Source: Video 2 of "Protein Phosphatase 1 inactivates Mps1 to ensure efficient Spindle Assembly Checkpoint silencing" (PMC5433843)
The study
The authors use cultured Drosophila S2 cells to ask how the checkpoint, which delays anaphase until chromosomes are attached to spindle microtubules, is switched off. They look at the kinase Mps1 and the phosphatase PP1 (PP1-87B in flies), using RNAi depletion and live imaging.

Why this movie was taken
It shows a cell depleted of PP1-87B, to be compared with a control cell (Video 1) and a cell depleted of both PP1-87B and Mps1 (Video 3). Green is Mad1-EGFP, a checkpoint protein expressed from the Mad1 promoter; red is mCherry-α-Tubulin, which marks microtubules. Single panel, spinning disk confocal; each frame is a maximum intensity projection, one every 60 s. The printed clock is in minutes, with 0 at nuclear envelope breakdown, and runs from -20 to 121 min. No scale bar is visible in the first and last frames.

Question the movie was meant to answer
In a cell lacking PP1-87B, how does mitosis progress over time, and where is Mad1 found during it?

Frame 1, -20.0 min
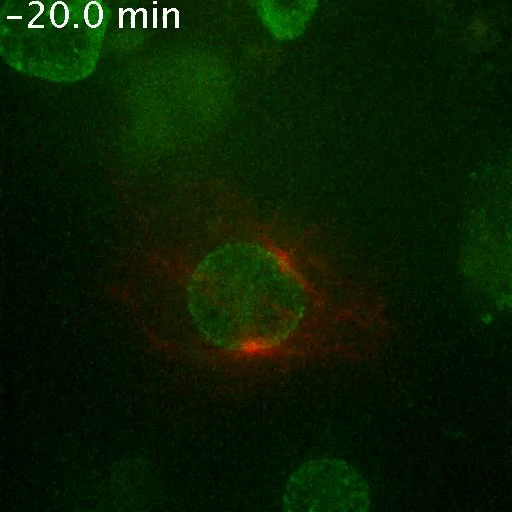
This Drosophila S2 cell is still before nuclear envelope breakdown, with Mad1 held at the nucleus and its microtubule arrays probably preparing to build a spindle. Mad1-EGFP outlines a closed, round nucleus and fills its interior more diffusely. In other work, Mad1 docks at nuclear pores through Tpr (Megator in flies), so the rim fits a pore-bound pool. Tubulin is concentrated at two well-separated sites against the envelope, one compact and one drawn out along the nuclear surface. These are probably separating centrosomal asters, as in late G2 or prophase, though without a centrosome or chromosome marker I can't be certain. Fainter microtubules spread through the cytoplasm, and neighbouring nuclei also carry Mad1.

After breakdown, Mad1 normally moves to kinetochores that lack microtubules. There, Mps1 kinase activity promotes its recruitment, and Mad1 with Mad2 drives production of the inhibitor that blocks APC/C and delays anaphase. As microtubules attach, Mad1 is stripped off along them by dynein, and phosphatases such as PP1 oppose the kinase signalling. With PP1-87B depleted, the movie tests whether this switch-off still works: how long the cell stays in mitosis, and whether Mad1 leaves kinetochores. Nothing yet reveals a defect, since the checkpoint's kinetochore platform has not been exposed.

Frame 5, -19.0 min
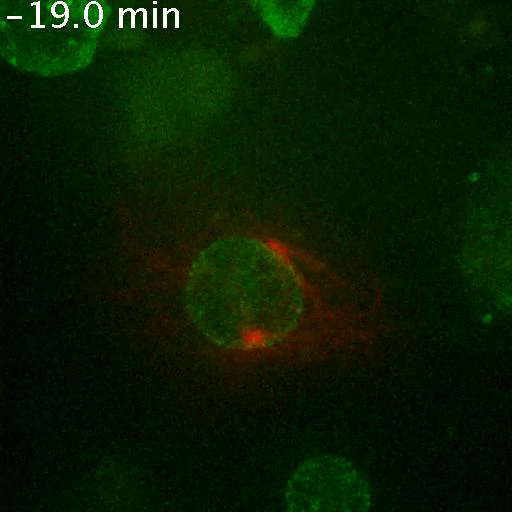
The two microtubule arrays are becoming more focused while the nucleus stays closed, which strengthens the reading of them as centrosomal asters. Tubulin at the formerly drawn-out site has gathered into a compact focus, with bundles running from it along the envelope and out into the cytoplasm. The opposite aster now lies just inside the nuclear outline. Because this is a projection, it is probably riding over or under the nucleus, or pressing into a dent, rather than entering it. Such shifts fit asters tethered to the envelope, in other cells by dynein, but the distance between the two has barely changed, so active separation isn't shown here.

Mad1 still forms a continuous rim with a diffuse interior pool and no distinct kinetochore-like spots. The barrier and its pore-bound Mad1 therefore appear intact, as expected 19 minutes before breakdown, and PP1-87B loss shows no visible effect on Mad1 yet.

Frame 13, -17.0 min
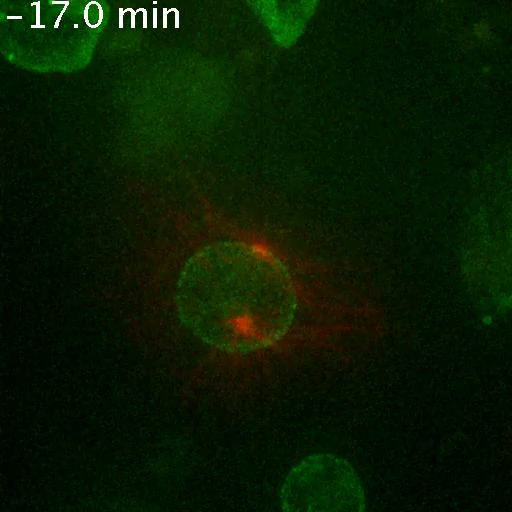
The asters are moving over the surface of a nucleus that is still closed, and their microtubules are turning over within a minute or two. The aster already inside the nuclear outline has slid further toward the middle and now shows short fibres radiating from it. The Mad1 rim runs unbroken past it, so it most likely sits on the upper or lower face of the envelope, which weakens the idea of a dent at the nuclear edge. The other aster stays pressed to the rim. A bundle reaching from it into the cytoplasm at -18 min is gone by -17, while a new bundle has appeared on the other side, probably through dynamic growth and shrinkage.

The asters look closer together, but a projection hides depth, so one could be travelling around the nucleus without true convergence. Motor forces, perhaps envelope-bound dynein, could drive this. Mad1 still marks the envelope, with no distinct kinetochore-like spots.

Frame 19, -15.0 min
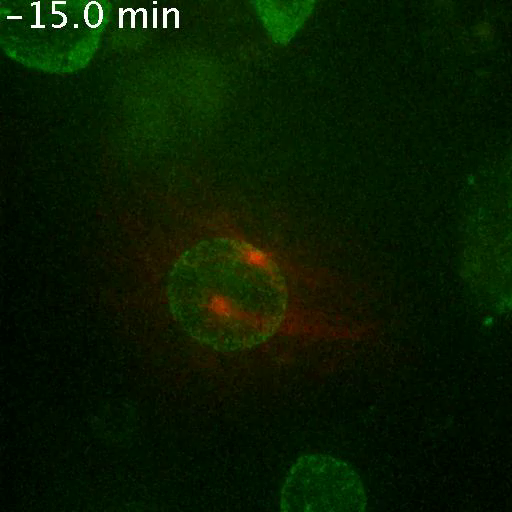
The centrosomal asters keep travelling over the closed nucleus, so spindle-pole positioning is still under way well before breakdown. The aster on the nuclear face has moved close to the middle of the nuclear outline, and its partner has slipped from the rim to just inside it. The nucleus itself shifts slightly, but too little to explain the first aster's movement, which therefore includes sliding relative to the envelope. Their projected spacing shrinks, yet asters on opposite faces of the nucleus could be separating in depth while appearing to converge.

Microtubules from the more central aster run across the nuclear face toward the cytoplasm. A long, sharp bundle beyond the rim at -16 min is shorter and more diffuse by -15, probably through continued turnover or movement out of focus. Such fibres could give motors or growing ends something to pull or push against, though no force is measured here.

Mad1 still outlines an intact envelope, without distinct kinetochore spots, so checkpoint relocation has not visibly begun.

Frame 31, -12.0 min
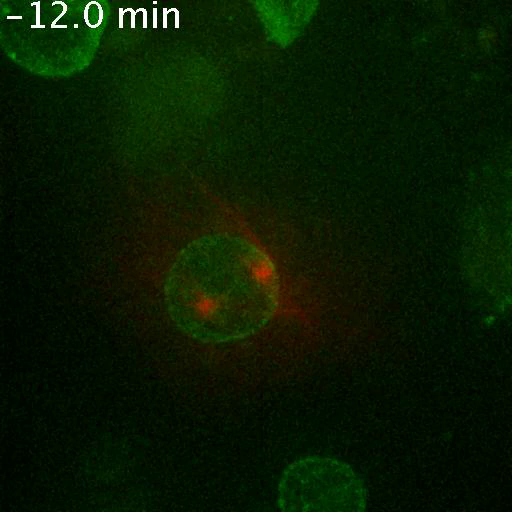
The two centrosomal asters are still moving over the closed nucleus, and the earlier narrowing of their spacing has reversed slightly. The aster on the nuclear face has crossed past the middle toward the far side, while its partner has slid along just inside the rim. The line between them has therefore turned and lengthened a little. Motors on the envelope or pulling on astral microtubules could drive this, but rotation of the nucleus with its attached asters could explain part of the turn. With depth hidden, the modest widening doesn't establish true separation.

The rim aster extends a sharp bundle past the nucleus at -14 min, which fades by -12. The other aster's long fibres across the nuclear face also fade, leaving short rays around a compact focus. Continued microtubule turnover probably explains this, though fibres may also leave focus.

Mad1 keeps its continuous rim and diffuse interior pool, with no clear kinetochore spots, so the envelope still appears to hold and the checkpoint's switch-off remains untested.

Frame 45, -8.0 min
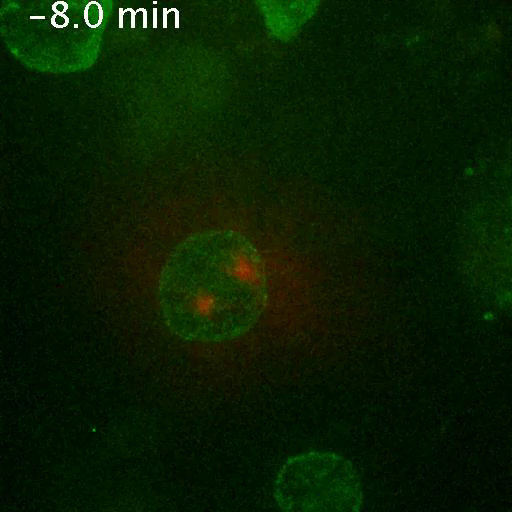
The cell is still in late G2 or prophase, and its interphase-like long microtubules seem to be giving way to short arrays gathered at the two asters. The sharp cytoplasmic bundles seen at -12 min soften and are no longer distinct by -8. A fibre that the more central aster extends across the nuclear face at -10 to -9 min is also lost. In other cells, rising Cdk1 activity makes microtubules shorter-lived while centrosomes gain nucleating capacity. That could be starting here, although fibres leaving focus or bleaching would look similar.

The outer aster creeps inward from the rim and broadens, so the projected spacing narrows again. The widening at -12 min was therefore not the start of sustained separation in this view, though depth remains hidden.

Mad1 still encloses the nucleus, but its rim looks thinner and more beaded. Without clear kinetochore foci or spillage of the nuclear pool, this doesn't establish pore disassembly or a PP1-87B effect.

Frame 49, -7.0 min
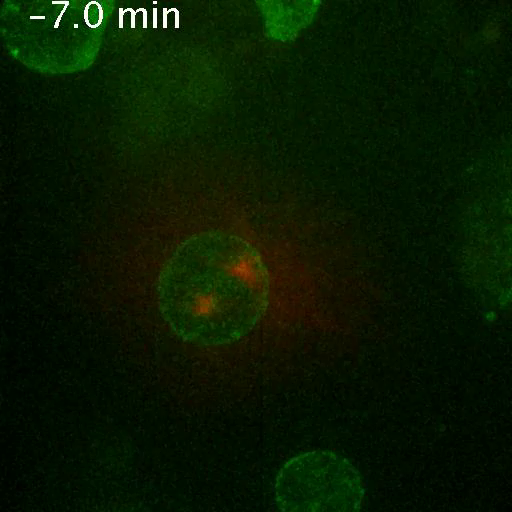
The cell is still holding in late G2 or prophase, and its two centrosomal asters have paused. Neither moves appreciably over this minute and their spacing is unchanged, so the slight convergence seen by -8 min does not continue. Both remain compact without regaining long, sharp cytoplasmic bundles, which fits the suggested shift toward shorter arrays but doesn't prove it.

Mad1 still traces a complete, round nuclear outline, more evenly than a minute ago. The beading at -8 min therefore looks like a passing fluctuation or a focus effect, not the start of progressive pore disassembly. The nuclear interior keeps its diffuse Mad1, with no clear spill into the cytoplasm and no distinct kinetochore foci. Mad1 thus remains mostly in its nuclear pools, and nothing here yet reports on how PP1-87B loss affects checkpoint silencing.

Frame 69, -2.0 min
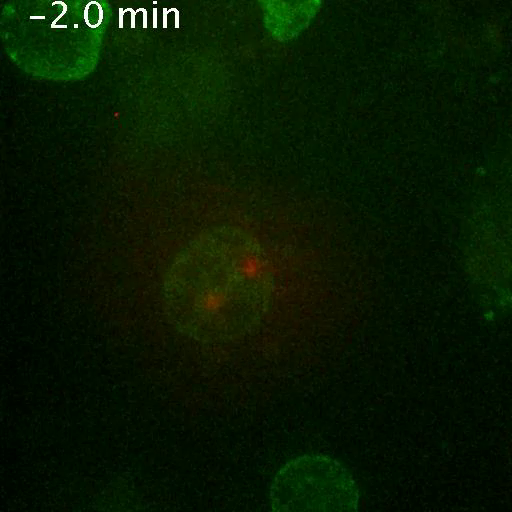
The nucleus is losing its permeability barrier and Mad1 is leaving the pores, so the cell is entering mitosis. The steps are ordered. Between -5 and -3 min soluble tubulin goes from being excluded from the nuclear space to being concentrated there, while the Mad1 rim fades into the interior signal. The diffuse nuclear Mad1 holds steady until -3 min and dims only at -2 min, so the pore-bound pool is probably released first and then leaks out. Neighbouring nuclei keep their Mad1, making bleaching an unlikely cause. A faint round outline remains at -2 min, which fits the semi-closed mitosis described in S2 cells, where membranes still surround the nuclear space in early prometaphase [PMC6003134]. In other cells, Cyclin B1-Cdk1 helps release Mad1 from pores [PMC7265330]. The leak starts 3 to 4 minutes before the clock's zero, which therefore marks a later stage.

The outer aster fans out at -5 min, then both become compact, and their spacing barely changes. Mad1 has no distinct kinetochore foci yet. Mitotic entry thus proceeds despite PP1-87B depletion.

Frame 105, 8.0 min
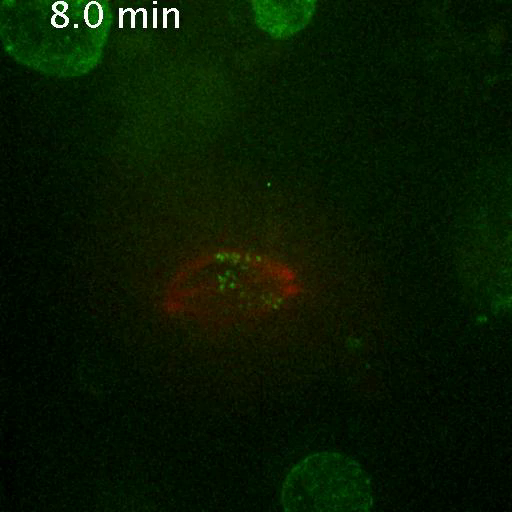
The checkpoint is now engaged: as the leaky nucleus gives way, Mad1 has loaded onto what are almost certainly kinetochores, so PP1-87B loss doesn't prevent its recruitment. A first short Mad1 streak appears at -1 min. At 0 min a few clusters stand out as the nuclear haze fades, and these brighten and spread into chains of puncta by 3 to 4 min. In other work, Mps1 signalling builds this platform on unattached kinetochores.

Meanwhile the asters build a bipolar spindle. Microtubules join them from 0 min, and the projected pole spacing more than doubles by 8 min as the axis turns, probably through motor sliding and microtubule growth, with some levelling in depth. One pole resolves into two foci, perhaps separate centrosomes or a loosely focused pole.

An outlying Mad1 group moves inward between 4 and 6 min, consistent with capture and congression, but the puncta don't yet form a single plate. One group, near a pole, looks fainter at 8 min, which could be early stripping or focus. At this stage, retained Mad1 is expected and isn't evidence of failed silencing.

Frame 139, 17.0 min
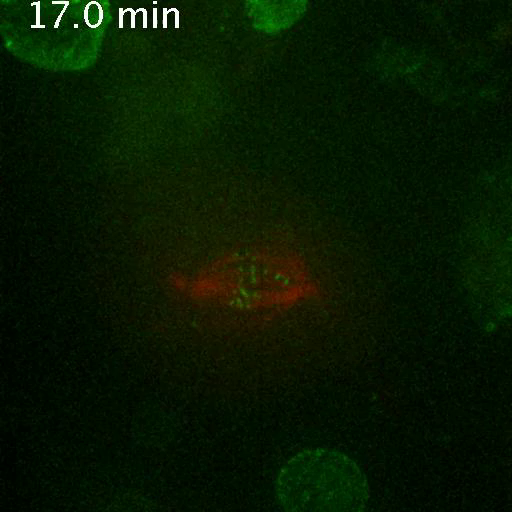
The cell has brought most of its kinetochores to the spindle equator, yet many still carry Mad1, so attachment seems to be advancing faster than checkpoint protein removal. The scattered Mad1 groups, including one near a pole, gather into a band across the spindle by 12 min. Thick microtubule bundles, probably kinetochore fibres, reach toward this band by 14 to 15 min. The pole with two foci converges to one, favouring a pole that was still being focused, while the opposite tubulin focus sits slightly apart from the spindle body, perhaps a loosely tethered centrosome.

A few puncta lie poleward of the band from 14 min. They could mark an unaligned chromosome or Mad1 being carried off by dynein. Mad1 looks dimmer by 17 min, but a neighbouring nucleus also dims slightly, so bleaching may contribute. Residual Mad1 on aligned kinetochores would fit slowed silencing without PP1-87B, but incomplete attachment could explain it too. No anaphase separation is visible.

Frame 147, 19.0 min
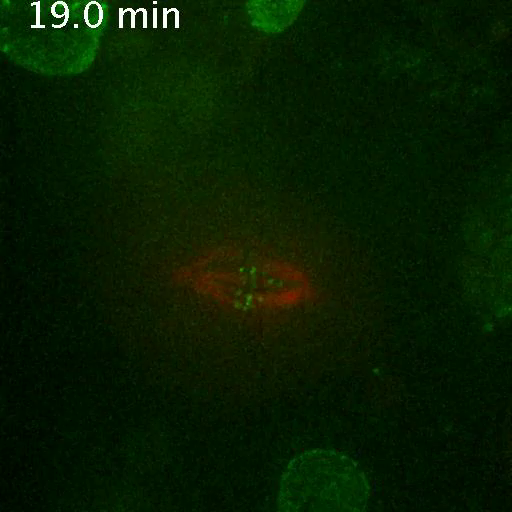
The spindle holds a metaphase-like arrangement, with Mad1 still on kinetochores and no sister separation, so the checkpoint is probably still signalling. The Mad1 puncta at 19 min are fewer and look more tightly clustered, but this is a single minute with a raised background, so it needn't be a real tightening. The remaining puncta are at least as bright as at 17 min. The dimming noted earlier therefore hasn't continued, and bleaching or focus may explain part of it. Thick tubulin bundles, probably kinetochore fibres, reach toward these clusters from both poles, yet Mad1 stays. That would fit slowed silencing without PP1-87B, but tubulin alone can't show whether every attachment is end-on.

Poleward of the band, neighbouring foci persist each minute without clear net progress to the pole or equator. This favours the kinetochores of an unaligned chromosome over Mad1 being carried off by dynein, and such a chromosome could by itself justify continued arrest. The outer tubulin focus stays a separate knob at its pole, joined to the spindle by fainter fibres, so that centrosome is probably loosely tethered.

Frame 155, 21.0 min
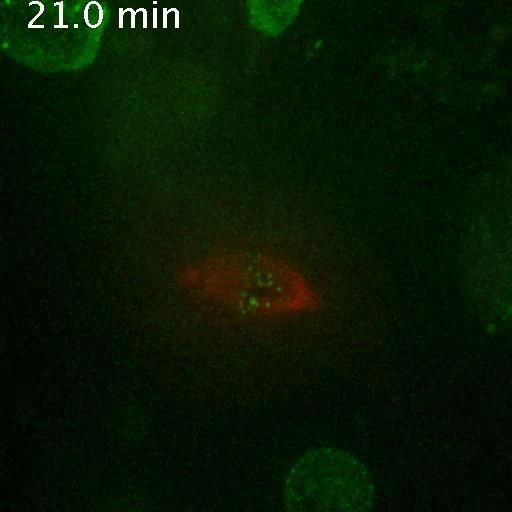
The checkpoint still appears active and the cell stays in a prometaphase- or metaphase-like state, with its kinetochores mostly near the equator. At 20 min Mad1 puncta are more numerous and brighter than at 19 min, several of them strung from the equator toward one pole, much as they were at 16 to 18 min. The tight clusters at 19 min were therefore a passing fluctuation or a focus effect. By 21 min fewer puncta lie poleward, so the straggling kinetochores may be rejoining the equator. The string toward one pole is one-sided, without two sets moving apart, so this isn't anaphase. Chromosomes probably shift along the spindle as attachments change, though dynein could carry some Mad1 poleward.

The poles keep roughly the same spacing while the axis turns slightly. The half-spindle opposite the strung-out puncta loses its distinct bundles by 21 min, from microtubule turnover or from tilting out of focus. The outer tubulin focus remains apart from that half. Persistent Mad1 fits either incomplete attachment or slowed silencing without PP1-87B.

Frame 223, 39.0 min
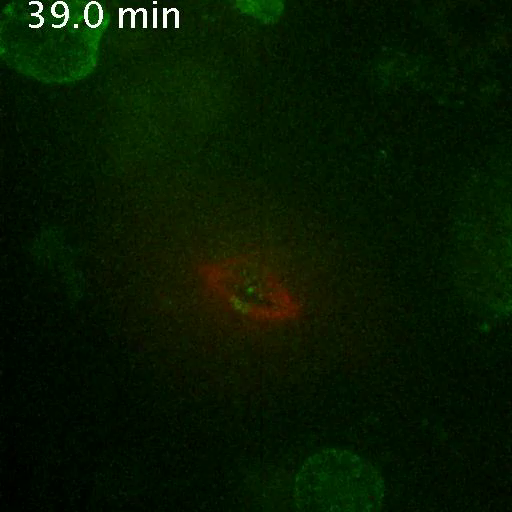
The cell brings its last straggling kinetochores to the spindle equator and still does not divide, so it is now held in a metaphase-like arrest. The Mad1 puncta strung toward one pole are gone from about 22 to 24 min. From then to 39 min about nine in ten or more puncta stay in the middle third of the spindle, mostly in a group inside it and another along one edge, without any two sets moving apart. By 39 min fewer puncta are distinct, leaving one bright focus and a blurred edge cluster, but partial stripping can't be separated from crowding or focus.

The delay is now measurable. In the study's control cell (Video 1), kinetochore Mad1 falls to near background between 14 and 20 min and anaphase starts at about 37 to 38 min. This cell is late for both, and clearly so for Mad1 loss.

The half-spindle that had lost its bundles regains tubulin by 24 to 27 min, so that loss was temporary. The spindle stays bipolar and is nearly 20% shorter by 39 min, through real shortening or tilt. Mad1 staying on equatorial kinetochores increasingly fits impaired silencing without PP1-87B, though alignment alone doesn't prove stable end-on attachment.

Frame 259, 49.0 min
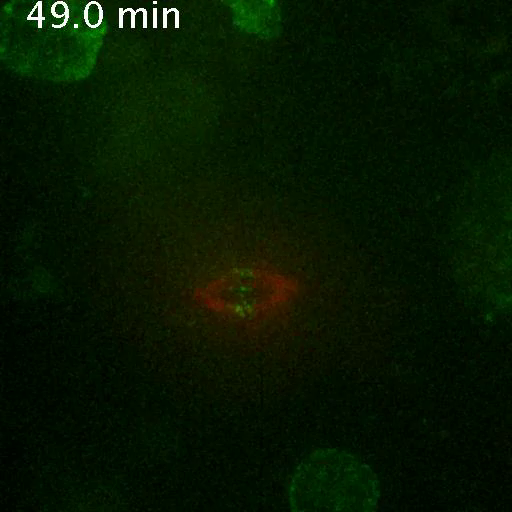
The cell stays arrested with its kinetochores near the equator and Mad1 still on them, which strengthens the case that checkpoint silencing is impaired without PP1-87B. Several Mad1 puncta reappear by 41 min, so the reduced number at 39 min was probably crowding or focus rather than lasting stripping. The puncta spread a little along the spindle at 41 to 44 min, gather again from 45 min, and form a narrow band across the spindle's width by 49 min. Tubulin borders this band on both sides, consistent with bipolar alignment, yet Mad1 hasn't cleared. End-on attachment still isn't shown directly.

The spindle rocks as a unit: its axis steepens until 45 min, then swings back about 40° to beyond its starting angle by 49 min, with little net change in pole spacing. Cortical motors pulling on astral microtubules could do this, and the turn may also bring the plate edge-on, making alignment look tighter. Sister kinetochores show no anaphase separation.

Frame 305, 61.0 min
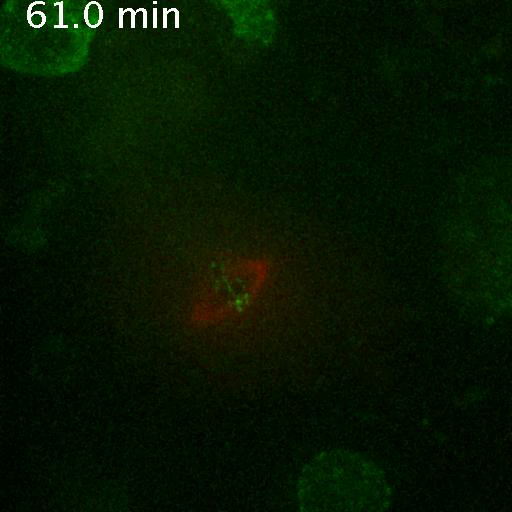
The cell is still arrested an hour after envelope breakdown, more than 20 minutes after the control cell of Video 1 enters anaphase, and its kinetochores hold an equatorial alignment without shedding Mad1. Mad1 puncta span the spindle from 49 to 61 min, so the band at 49 min was more than a momentary alignment, although it loosens and tightens. Their brightness is unchanged over this interval. Persistent Mad1 on a lasting plate is what impaired silencing without PP1-87B would predict. Individual attachments could still be unstable, since PP1 in other systems opposes Aurora B, which destabilises them. In fly oocytes, however, PP1-87B is proposed to destabilise end-on attachments [PMC6581285], so its loss need not weaken them.

The spindle keeps its orientation until about 53 min, then swings roughly 40° by 61 min, fastest after 57 min, with little change in pole spacing. The Mad1 band turns with it and stays across the axis, so the chromosomes are probably mechanically coupled to the spindle while cortical forces rotate it. By 61 min, tubulin is weak around one end of the band, where puncta persist. Those kinetochores may have fewer microtubules, or their fibres may lie out of focus. No sister separation is visible.

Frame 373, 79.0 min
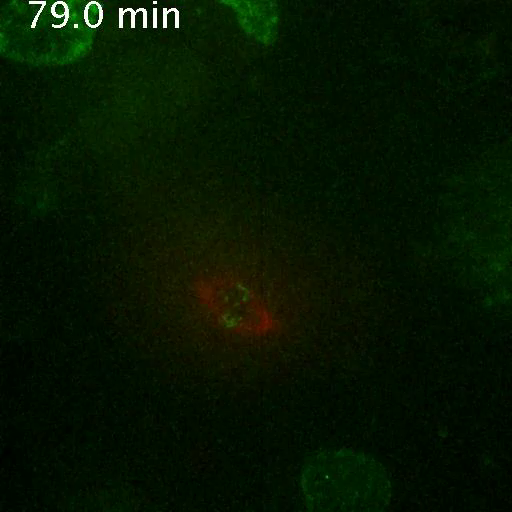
The cell is still arrested 79 minutes after envelope breakdown, with many kinetochores retaining Mad1, so the checkpoint is probably still active. Mad1 puncta persist throughout, but the equatorial band repeatedly loosens: some puncta extend beyond the spindle edge at 64 to 67 min, then two groups form at opposite sides of the equator by 76 to 79 min. The line between those groups runs across the spindle axis, so this isn't anaphase. Chromosomes may encircle the spindle, or may have shifted sideways; projection hides which. Slight Mad1 dimming by 79 min isn't enough to show stripping.

The spindle holds its angle until about 64 min, then turns roughly 70° by 76 min and slows, while staying bipolar with little net change in pole spacing. Cortical motors probably keep pulling on astral microtubules, so force generation continues without anaphase. Impaired silencing without PP1-87B fits well, but this uneven alignment keeps unstable attachment as a possible contributor.

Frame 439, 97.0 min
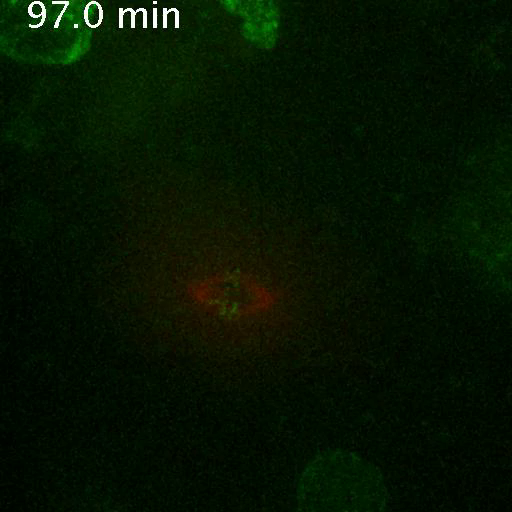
The cell stays arrested at 97 minutes after envelope breakdown, its kinetochores still carrying Mad1 while the spindle keeps rotating without dividing them. Mad1 puncta persist throughout. The two lateral groups of 79 to 82 min become linked by intervening puncta from 85 to 88 min, then form an uneven band across the equator that reaches past the spindle's edges by 97 min. The lateral split was therefore a passing rearrangement of chromosomes, perhaps partly an effect of viewing angle. Mad1 is a little dimmer by 97 min, but a neighbouring nucleus fades too, so stripping isn't shown.

The spindle turns about 40° by 88 min, then apparently swings back about 50° by 91 min and settles by 94 min, with pole spacing nearly constant. The Mad1 band turns with it, so the chromosomes remain coupled to the spindle. Shifting cortical pulling on astral microtubules probably drives this reversal. Such lasting retention supports impaired silencing without PP1-87B, though unstable attachment could contribute.

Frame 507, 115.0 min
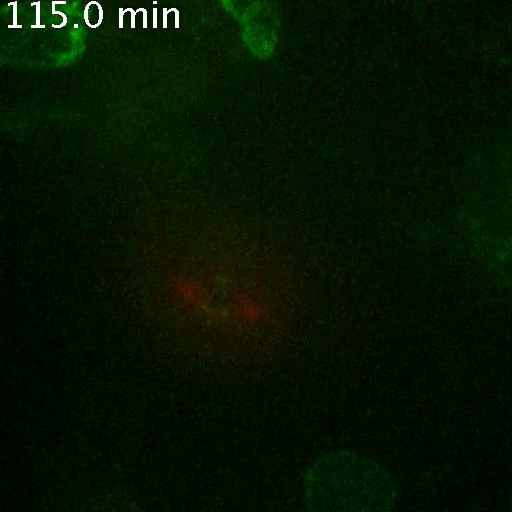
The cell remains in mitotic arrest nearly two hours after envelope breakdown, with kinetochores still holding Mad1 and no sister separation. Mad1 puncta stay between the two poles throughout, spreading into a wider, looser group by 106 min and then regathering across the equator by 113 min. Chromosomes are probably still making small adjustments on the spindle without satisfying or silencing the checkpoint. Mad1 looks weaker by 115 min, but puncta were clear a few minutes earlier and tubulin fades too, so focus or bleaching is likelier than final stripping.

The spindle has not settled: it swings roughly 40° by 105 min, most of the way back by 111 min, and keeps rocking through smaller angles after that. Force from the cortex on astral microtubules is probably still shifting. Pole spacing is steady until 114 min, then reads about a tenth longer at 115 min as tubulin concentrates in the two half-spindles with little between them. Mad1 still sits in that gap as one group across the axis, so this is probably the spindle levelling in depth, not anaphase. Retention this long continues to favour failed silencing without PP1-87B, though attachment stability remains untested here.

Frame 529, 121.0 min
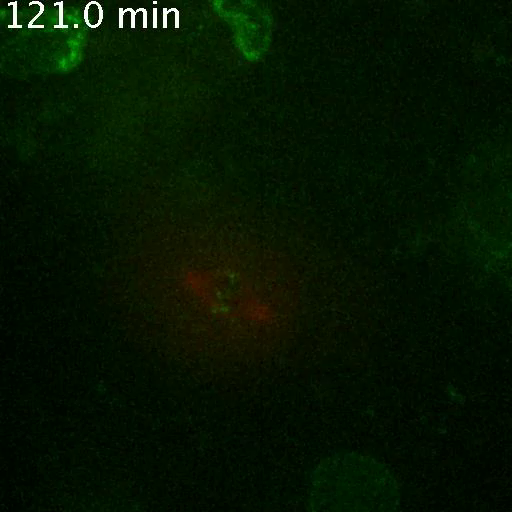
The cell ends the movie still in mitotic arrest, with kinetochores carrying Mad1 121 minutes after envelope breakdown. Mad1 puncta sharpen again from 118 min and by 121 min lie in a few clusters across the equator, so the weakening at 115 min was not final stripping. The spindle turns roughly 10 to 15° by 118 min and then changes little. Its poles stay about the same distance apart and the Mad1 clusters remain between them, so sisters show no anaphase separation.

Over the whole movie, PP1-87B depletion allows mitotic entry, Mad1 recruitment and bipolar spindle assembly, but Mad1 never clears, even with kinetochores at the equator. The brightest puncta lose about half their signal after 17 min, as does a neighbouring interphase nucleus, so bleaching can account for the loss. The control cell (Video 1) clears most Mad1 by about 18 to 20 min and divides from 37 to 38 min; this cell overruns that by more than 80 minutes. Without PP1-87B, phosphorylation that keeps Mad1 on kinetochores is probably not reversed. The cell lacking both PP1-87B and Mps1 (Video 3) shows little kinetochore Mad1 and starts elongating its spindle by about 15 min, so the arrest needs Mps1. As Mps1 also builds the checkpoint, that doesn't by itself show PP1-87B acts on Mps1. Unstable attachments remain a weaker alternative.

